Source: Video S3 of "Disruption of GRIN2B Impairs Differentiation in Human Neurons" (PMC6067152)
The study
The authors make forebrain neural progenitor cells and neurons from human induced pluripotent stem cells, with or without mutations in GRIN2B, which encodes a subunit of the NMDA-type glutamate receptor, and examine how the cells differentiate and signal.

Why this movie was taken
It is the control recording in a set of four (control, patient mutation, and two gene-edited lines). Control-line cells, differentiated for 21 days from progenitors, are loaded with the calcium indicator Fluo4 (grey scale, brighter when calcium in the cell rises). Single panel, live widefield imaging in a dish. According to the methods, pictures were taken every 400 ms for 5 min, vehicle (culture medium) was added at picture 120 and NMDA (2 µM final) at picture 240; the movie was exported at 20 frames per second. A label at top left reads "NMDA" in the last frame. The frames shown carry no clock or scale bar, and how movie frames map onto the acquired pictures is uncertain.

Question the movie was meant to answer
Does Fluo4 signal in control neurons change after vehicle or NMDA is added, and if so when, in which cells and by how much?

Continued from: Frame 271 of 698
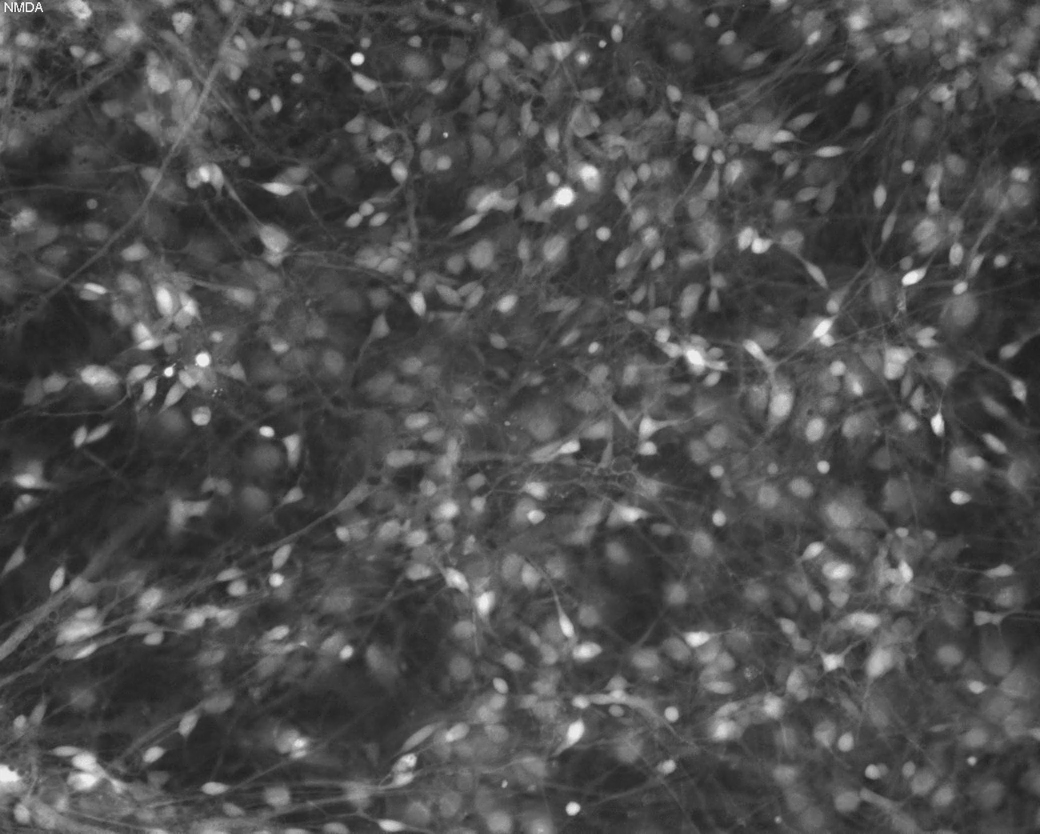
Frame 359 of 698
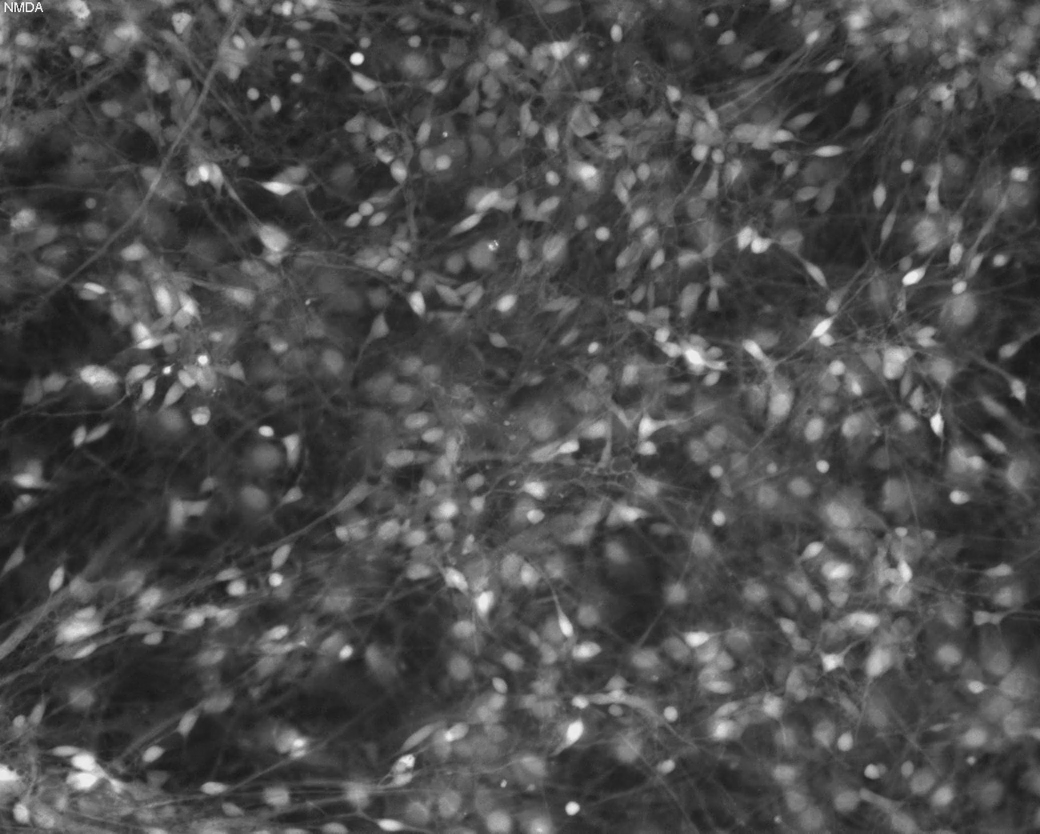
The neurons complete their calcium rise and hold it, so by about 48 seconds after NMDA the response is a plateau rather than a brief spike. Most somata are higher than 12 seconds after NMDA, and the typical cell stands at about 2.8 times its level before NMDA; about one in ten has already eased. The spaces between cells dim slightly meanwhile, so the gain is not haze. NMDA remains in the dish, and desensitization is probably limited at this low dose, so continued entry could nearly match extrusion by pumps and exchangers.

Pale neighbours do not catch up in absolute signal, which favours stable differences in receptors, maturity or dye loading over slow agonist delivery. No culture-wide wave or synchronized transient appears, and the scattered single-cell transients seen before NMDA have become rare.

The loose cell drifts onward, comes to rest as a compact bright disc, then shrinks and fades to speckles. Sinking into focus does not easily explain that fading; it is probably losing dye through a failing membrane. From about 41 seconds after NMDA the brightest compact body on the left shrinks to little more than half its bright area within 10 seconds, and the smaller one beside it shrinks by about a quarter. Both could be losing dye in the same way.

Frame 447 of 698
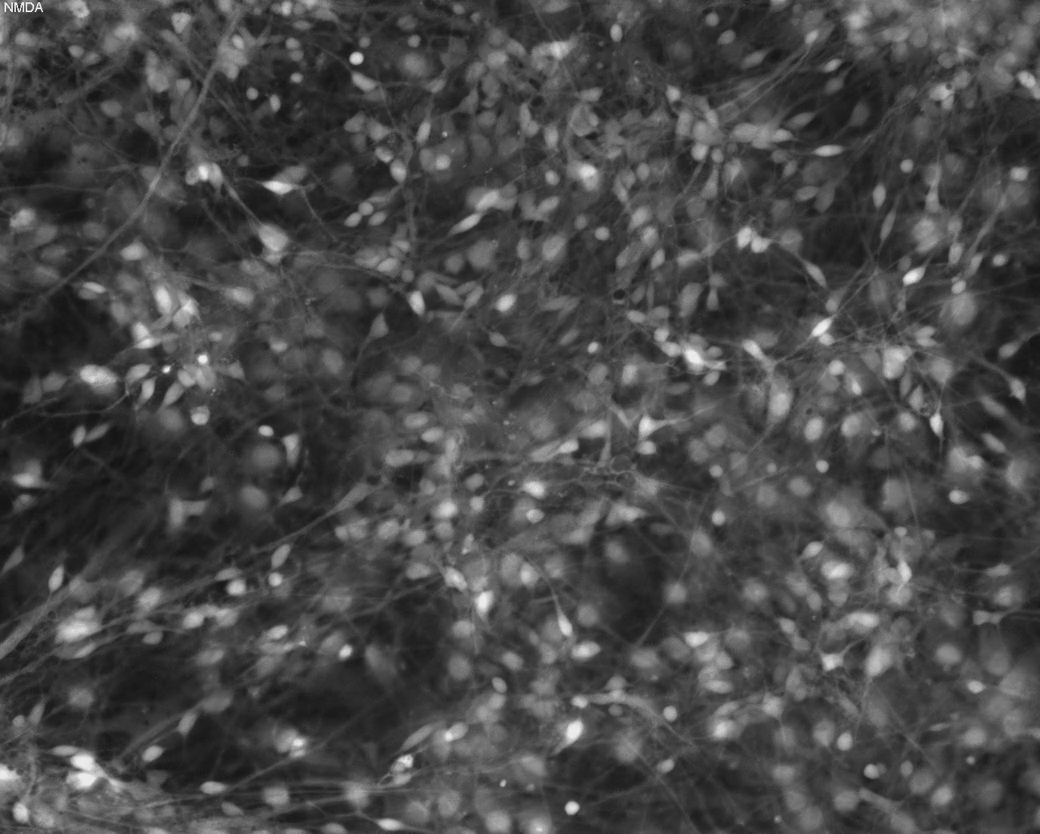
The responding neurons keep most of their raised calcium from about 48 to 83 seconds after NMDA, with no general return to baseline. The typical soma slips by only a few per cent. Bright somata in the central cluster and where processes converge ease a little more, while pale cells hold level, so the decline is not a uniform loss of light. It could reflect partial desensitization or stronger extrusion in the most loaded cells. NMDA, unlike glutamate, is poorly taken up by transporters, so it probably stays in the medium and keeps some channels open. Mitochondria may also take up part of the load.

Prolonged calcium entry can injure neurons, but these somata keep their shape and dye, with no obvious swelling or second calcium surge. Low dose and immaturity may limit the load, and injury could come later.

The loose speckled cell fades until it is no longer distinguishable, consistent with dye loss, although drifting out of focus remains possible. A compact body among the upper cells, bright since before vehicle, almost vanishes within about 2 seconds, roughly 50 seconds after NMDA, while nearby neurons hold theirs. So abrupt a loss suggests rupture or detachment of an already failing cell.

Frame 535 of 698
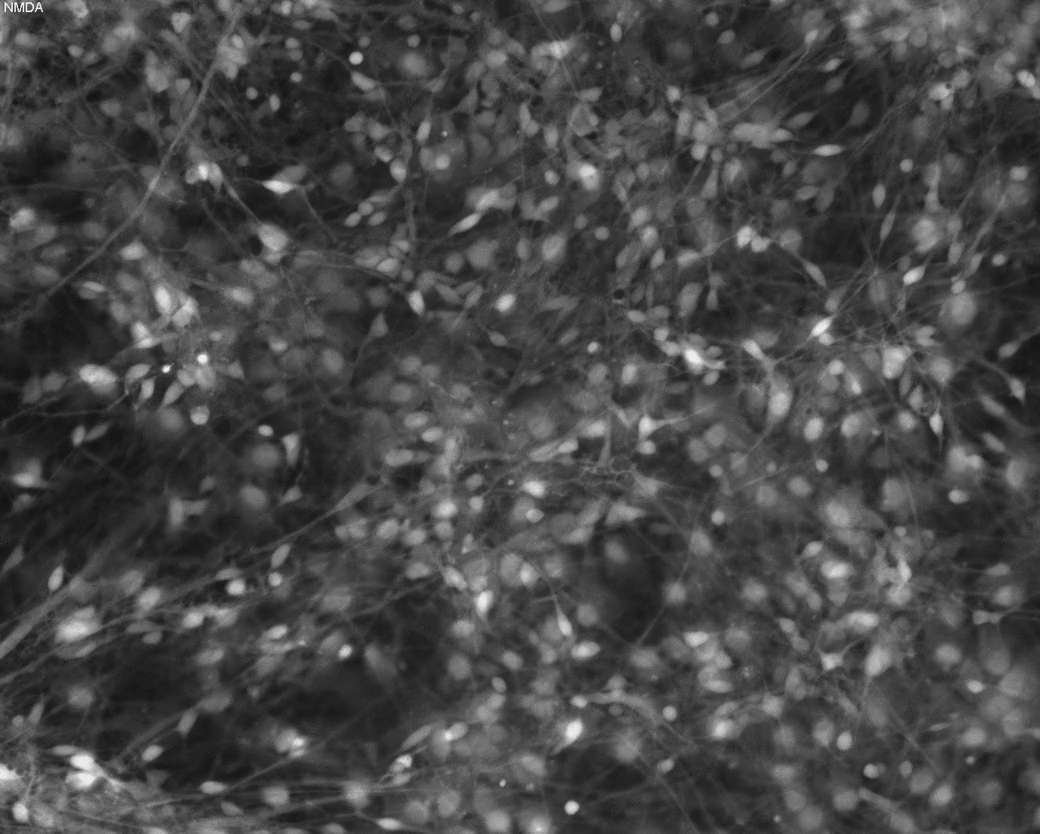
The responding neurons still hold most of their raised calcium from about 83 to 118 seconds after NMDA, the typical soma easing by about 5 per cent. The bright soma where processes converge and its neighbours in the central cluster stay well above paler cells but lose the most, while pale cells do not decline. A few tapered somata, such as one at the right edge of that network, dim clearly. The decline is gradual and has no sharp onset, so it fits slow desensitization or calcium-dependent inactivation of NMDA receptors, or increased extrusion. Dye bleaching should affect pale cells too and caused no visible loss before NMDA, so it is probably a minor part.

No new cells clearly join, and no shared oscillation or wave appears. The single-cell transients that came and went before NMDA are no longer seen in any soma followed. Sustained depolarization and raised calcium may inactivate the channels or stores behind them, or leave the indicator less room to report them. This supports tonic entry set by each cell's own channels and pumps over recurrent network bursting. Somata and processes keep their outlines, with no visible swelling or delayed calcium surge so far. Whether the plateau needs continuing receptor activity would require washout or an antagonist.

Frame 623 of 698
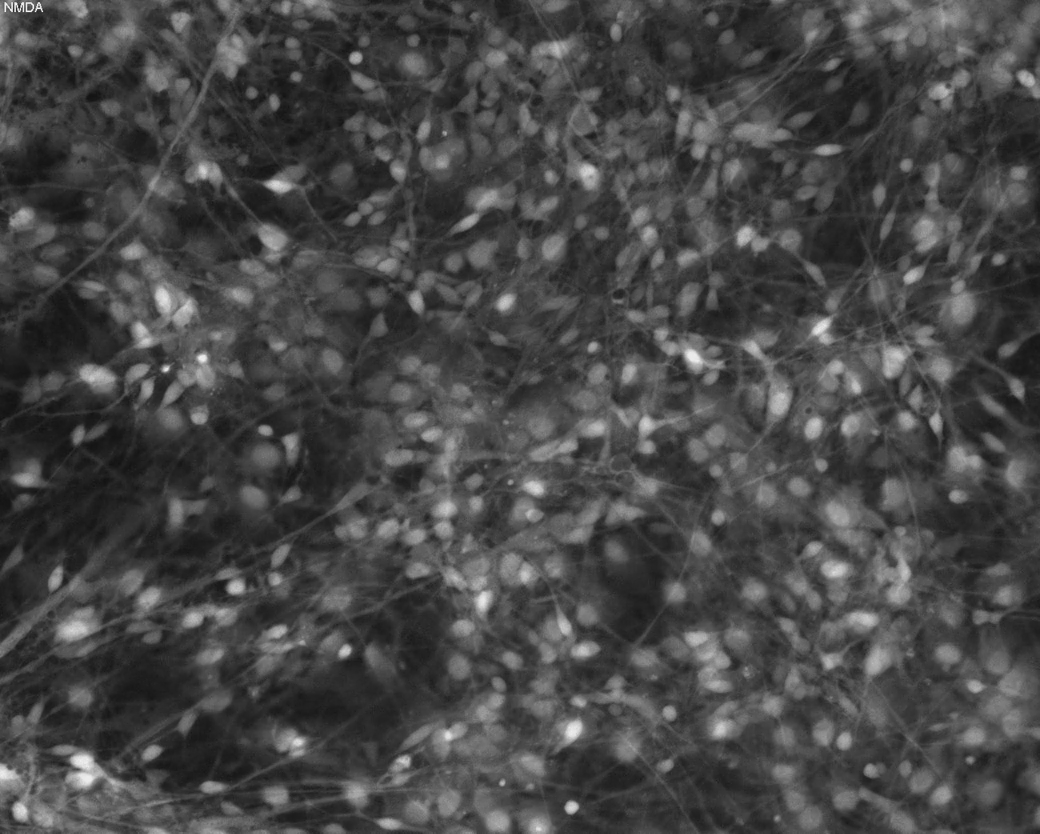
The responding neurons still hold calcium above their level before NMDA from about 118 to 153 seconds after it arrived, so the plateau persists with a shallow decline of about 4 per cent in the typical soma. The soma where processes converge and the tapered cells near it dim more, as do the brightest cells of the central cluster, without a sudden drop. Pale cells and the spaces between cells stay level, so bleaching or fading background is unlikely to account for most of the loss; slowly shrinking entry or growing extrusion in the most loaded cells fits better. Entry through NMDA receptors and any voltage-gated channels they recruit is probably still almost matched by pumps, exchangers and mitochondrial uptake.

No clear new responder, spontaneous transient or secondary surge appears. Cells that were pale after the first seconds stay pale even after two and a half minutes in agonist, which further supports lasting differences between cells, though dye loading could contribute. The attached neurons keep their outlines without obvious swelling, so this low dose causes no visible acute injury here; later damage cannot be excluded.

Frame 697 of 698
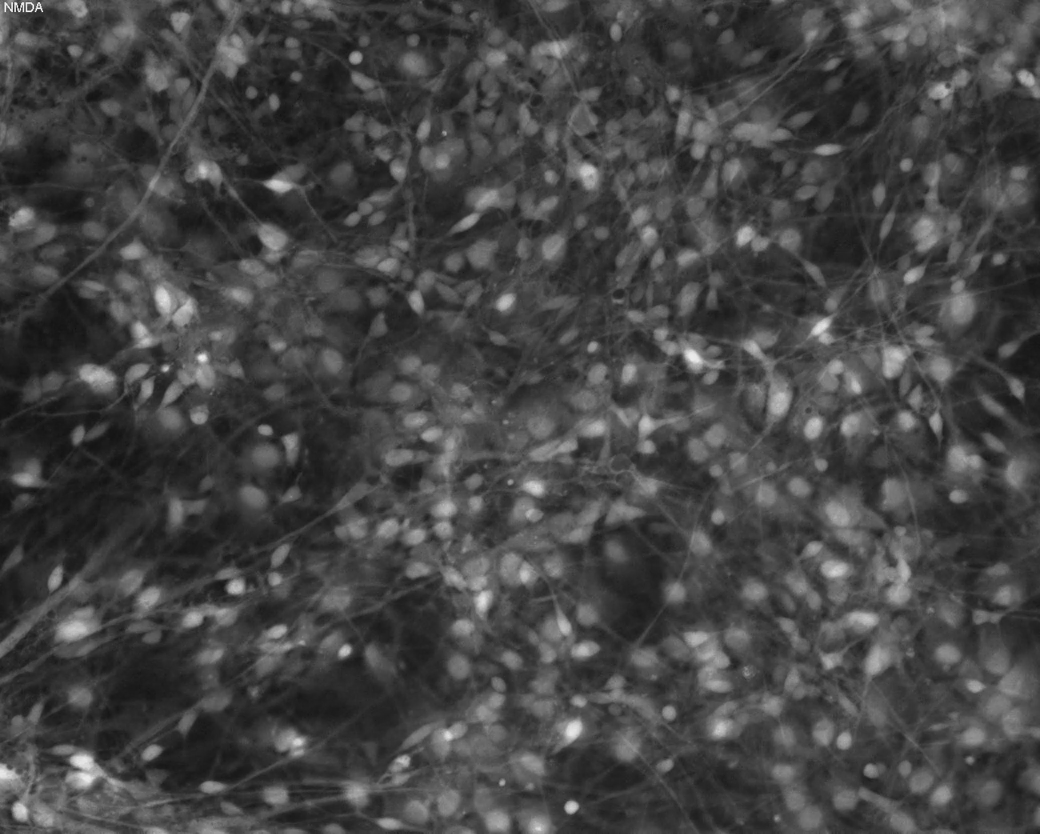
The responding neurons end the recording with calcium still raised, about 183 seconds after NMDA, and dim only slightly over these last 30 seconds. Somata where processes converge, in the central cluster and beside the lower-left fibre bundle stay brighter than their pale neighbours. The typical cell still shows a little over twice its net Fluo4 signal before NMDA and keeps about four fifths of its peak gain, but a quarter of cells have lost about 40 per cent or more. No new cell joins, and no transient, wave, secondary surge or swelling appears. Such a plateau supports continued entry nearly matched by extrusion, although calcium held by impaired clearance would look similar.

Overall, vehicle gave a brief haze and scattered single-cell transients much like the baseline, whereas NMDA was followed within about a second by a rise in nearly all somata that lasted to the end. This fits working NMDA receptors in these control cells, but the focus and background shift at addition leaves its exact size uncertain. The movie cannot show how much calcium passes through GluN2B-containing receptors themselves or through recruited voltage-gated channels; that would need selective blockers.

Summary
Most of these control neurons keep calcium near rest for the first 48 s, but about 1 in 12 of the 630 somata followed shows an isolated Fluo4 rise, typically lasting about 12 s. Vehicle (frame 120, 48 s) brings a culture-wide haze and no shared rise; scattered transients continue, in about 1 in 8 somata, most of them 8-19 s after the addition. NMDA arrives at frame 240 (96 s). Nearly every soma brightens beyond its surroundings within a second. Half of the gain is reached at about 2-7 s in most cells, and the population peaks about 45-50 s after NMDA. It then declines slowly, mainly in the brightest cells, to the end (279 s, about 183 s in NMDA). No spontaneous transients are found in the later plateau.

The likely sequence is that NMDA opens receptors and calcium enters. Depolarization then relieves magnesium block and may recruit voltage-gated channels, until extrusion and mitochondrial uptake nearly match entry. The attached neurons show no swelling or second surge. The gaps between cells also stay brighter than before NMDA, so added background or out-of-focus light from other cells contributes to the raw gain.

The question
The movie largely answers it. Vehicle causes no culture-wide calcium response: frames 125-239 show haze and isolated transients, only slightly more frequent than at baseline. NMDA is followed by a sustained rise in nearly all somata from frame 241, still climbing at 271, highest near 359 and persisting at 697. The absolute gain is largest in the upper central cluster, where processes converge and beside the lower-left fibre bundle; paler cells gain less in absolute terms but at least as much in proportion.

Net of local surroundings, the typical soma reaches about 1.6 times its earlier level within a second, 2.5 times by 12 s and 2.8 times at the peak, and ends at about 2.3 times. These are displayed intensities, not calcium concentrations: focus and background shift at the addition, dark regions were clipped before it, and Fluo4 is not ratiometric. In the companion recordings the same measure at about 24 s after NMDA gives 2.6-fold here, 1.8 in the reduced-dosage line, 1.5 in the patient line and no rise in the loss-of-function line. The addition alone therefore need not produce the rise, and the order fits GRIN2B-dependent receptors, but each is a single dish. Without an antagonist, the movie cannot prove that NMDA receptors carry the calcium.

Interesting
1. Neighbouring cells differ strongly in brightness, and pale cells do not catch up in three minutes, yet their proportional rise is as large. Dye loading or depth may therefore explain much of the contrast, with mixed maturity or receptor number adding to it. I am fairly sure of the pattern, less of its cause. Use a ratiometric dye, add a saturating ionophore at the end, then stain the same cells for neuronal markers and GluN2B.

2. Single-cell transients occur before and during vehicle, about a third of the cells active before it repeat, and one small structure pulses every 6-9 s; they are absent from about 70 s after NMDA. I am fairly sure of this, though a bright indicator could hide small events. Sustained depolarization may silence the channels or stores behind them, and flow may trigger some of those after vehicle. Record longer without additions, with tetrodotoxin, calcium-channel blockers or ER store depletion.

3. The brightest compact body on the left shrinks from about 41 s after NMDA, and another among the upper cells almost vanishes within 2 s at about 50 s. They could be dying cells that rupture, leak dye or detach; whether NMDA hastens this is a guess. Add propidium iodide, and compare with vehicle alone and NMDA plus an antagonist.

